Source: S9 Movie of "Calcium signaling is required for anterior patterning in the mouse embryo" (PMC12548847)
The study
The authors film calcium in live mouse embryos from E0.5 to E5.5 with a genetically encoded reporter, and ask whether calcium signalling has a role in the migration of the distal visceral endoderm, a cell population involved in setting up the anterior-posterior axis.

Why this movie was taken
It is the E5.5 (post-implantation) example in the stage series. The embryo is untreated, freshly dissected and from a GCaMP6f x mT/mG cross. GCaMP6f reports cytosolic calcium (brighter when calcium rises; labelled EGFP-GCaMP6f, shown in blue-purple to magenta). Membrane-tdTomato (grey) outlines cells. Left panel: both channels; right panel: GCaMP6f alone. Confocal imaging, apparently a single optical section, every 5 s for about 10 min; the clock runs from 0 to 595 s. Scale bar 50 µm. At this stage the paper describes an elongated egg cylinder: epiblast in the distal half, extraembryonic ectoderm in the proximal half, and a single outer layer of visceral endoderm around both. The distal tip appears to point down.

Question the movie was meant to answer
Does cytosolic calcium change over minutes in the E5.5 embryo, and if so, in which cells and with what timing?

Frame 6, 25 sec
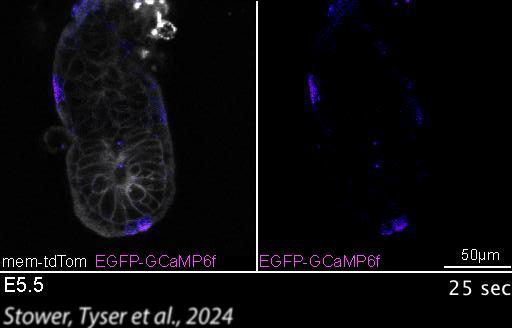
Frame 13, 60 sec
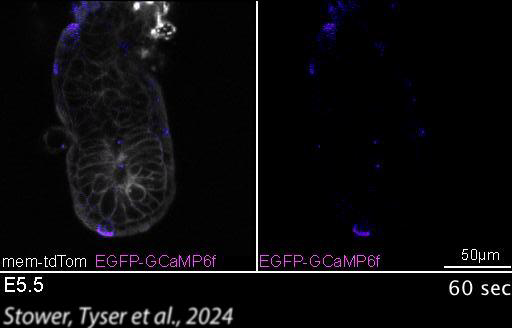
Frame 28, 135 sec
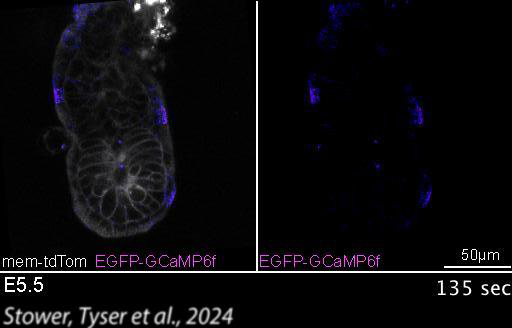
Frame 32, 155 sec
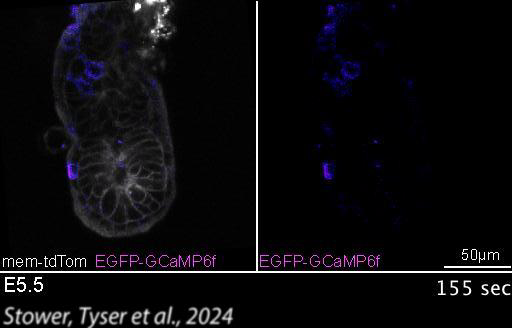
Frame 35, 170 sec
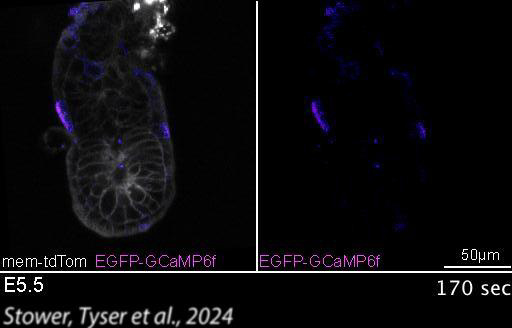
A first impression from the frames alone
Two distal-tip cells start out of step and converge until they fire together. Frames: early on, one side of the tip fires alone (about 20-30 s, 185 s, 300-305 s) and the other follows after it has dimmed (about 60 s, 205-210 s, 330-340 s). By 450-460 s they overlap (frame 92), and at 585-595 s both are lit together (frames 119-120). The delay goes roughly 35, 20-25, 25, 5-10, 0-5 s. The summary compared the tip cell with its neighbour up the flank, which drifts apart, and did not examine this pair. Known: weakly coupled oscillators can pull into phase, through gap junctions or ATP for example. Inference: this may be entrainment in the prospective migratory region, but two uncoupled cells with slightly different periods would also pass through coincidence once. Only five cycles are visible, and the first-firing side may include more than one cell.

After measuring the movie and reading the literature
Apparent tip-cell synchrony mixes up two neighbouring cells
Calcium pulses on the two sides of the mouse embryo's tip seem to drift into step only because two neighbouring cells on one side were counted as one; followed cell by cell, neither delay shrinks steadily over the five cycles, and the inner pair coincides once, at the end.

What cannot be tested comes first. The movie ends at the coincidence, so persistence is unknown; there is no coupling block and no DVE marker. Mechanism and any link to migration are untested.

The reader proposed that two visceral endoderm cells beside the distal tip start out of step and converge. Pulses occur on both sides in 5 of 5 cycles, and both sides are lit at the end. The convergence is not there, because the right side is two cells.

A line scan shows L0 left of the tip and, on the right, R0 near the tip and R1 about 10 µm further out. Membrane ridges separate L0, a weakly responding cell, R0 and R1. R0 lights alone at 420-435 s; R1 lights with L0 at 450-465 s; R0 lights with L0 at 585-595 s. R0 and R1 footprints overlap by only 0.04, and the last flash matches R0 (0.75), not R1 (0.03). The reader's short fourth delay therefore belongs to R1 and the near-zero fifth to R0. This meets the reader's own refutation test.

R0 leads L0 by 35, 20, 40, 35, 0 s; R1 leads by 45, 30, 30, 5, 20 s. Neither of the two series narrows step by step to the end. R0 drops in one step, in a long interval. R1 does shorten to 5 s by cycle 4, then widens.

Over the whole movie L0 shows no relation to R0 (p=0.73) or R1 (p=0.46), while 6 of 15 adjacent pairs do. The test is permissive (10 of 105 distant pairs pass) and weak for late coupling. Ending within 5 s is ordinary: 12 of 105 distant pairs here, about 11% in simulation.

Measurements against independence: late-half correlation is higher (L0-R1 0.41 against -0.19 early); strictly monotone convergence is uncommon in simulation (2-6%); and 4 of 21 overlapping cross-tip segment pairs in two S10 embryos are correlated. So I do not claim that cells across the tip are never coupled, only that this pair does not converge as described. Progressive convergence was seen in 0 of 2 S10 embryos, with incomplete detection.

The paper says transients are not coordinated across the embryo but run through small neighbouring groups, and are not distinct in the DVE region. Its S1 Fig appears to outline this embryo's 16 embryonic visceral endoderm cells and plot them all. Nothing biological is left as new; what remains is a caution to segment before measuring phase.

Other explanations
1. True entrainment across the tip, about 6%. For: 0 s onset difference in the last cycle; higher late correlation; R1's lead falls to 5 s in cycle 4; some correlated cross-tip segments in S10. Against: R0 does not narrow over cycles 1-4; R1 widens again to 20 s; 0 of 2 other embryos converge; whole-movie correlation absent. The recording ends at the coincidence, so persistence cannot be tested.
2. A local sequence from the right flank reaching the tip, about 10%, compatible with the mix-up. For: the lit position moves Rflank 530 s, between 550-560 s, R1 565 s, R0 585 s. Against: 1 of 5 cycles only; L0 lights in the same 5 s frame as R0, with a weakly responding cell between; the whole-movie Rflank-R1 test is negative (p=0.33).
3. Steady drift through coincidence at constant period difference, about 5%. Against: R0 delays 35, 20, 40, 35, 0 are not a constant slope.
4. Motion, focus or display artefact in the pulses, under 3%. Against: ≤0.7 px drift; separate cell-shaped footprints.
5. R0 and R1 are two parts of one cell, about 5%. For: they are correlated (0.48) and adjacent. Against: membrane ridge at x≈138-139, and separate firing by 20-30 s in cycles 4 and 5.

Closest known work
PMC12548847 (opened): nearest, apparently the same embryo; reports local sequential transients without embryo-wide coordination and plots all emVE cells in S1 Fig. It does not test cross-tip pairs; nothing biological is left as new here.
PMC5317010 (opened, passages): Drosophila imaginal discs show local spikes and gap-junction-dependent waves and oscillations; different animal; no gradual pairwise phase pulling in the passages read.
PMC5059139 (abstract only): asynchronous calcium oscillations in the E7.75 mouse cardiac crescent.
PMC13244296 (abstract only): asynchronous calcium oscillations in MDCK epithelium.

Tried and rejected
Single right-hand ROI (two footprints and a membrane ridge). Whole-movie cross-correlation for L0-R0 and L0-R1 (no relation; low power for late coupling; 10 of 105 non-adjacent pairs pass at p≤0.05, so the test is permissive). Half-movie correlations (higher late, no significance computed). Threshold change 20-50% (R0 stable; R1 misses weak pulses). S10 onsets on line segments miss pulses, and embryo 1 crosses burned-in text; its correlated segment pairs go partly against independence and are reported. Simulation assumes about 130 s periods and does not model local coupling.

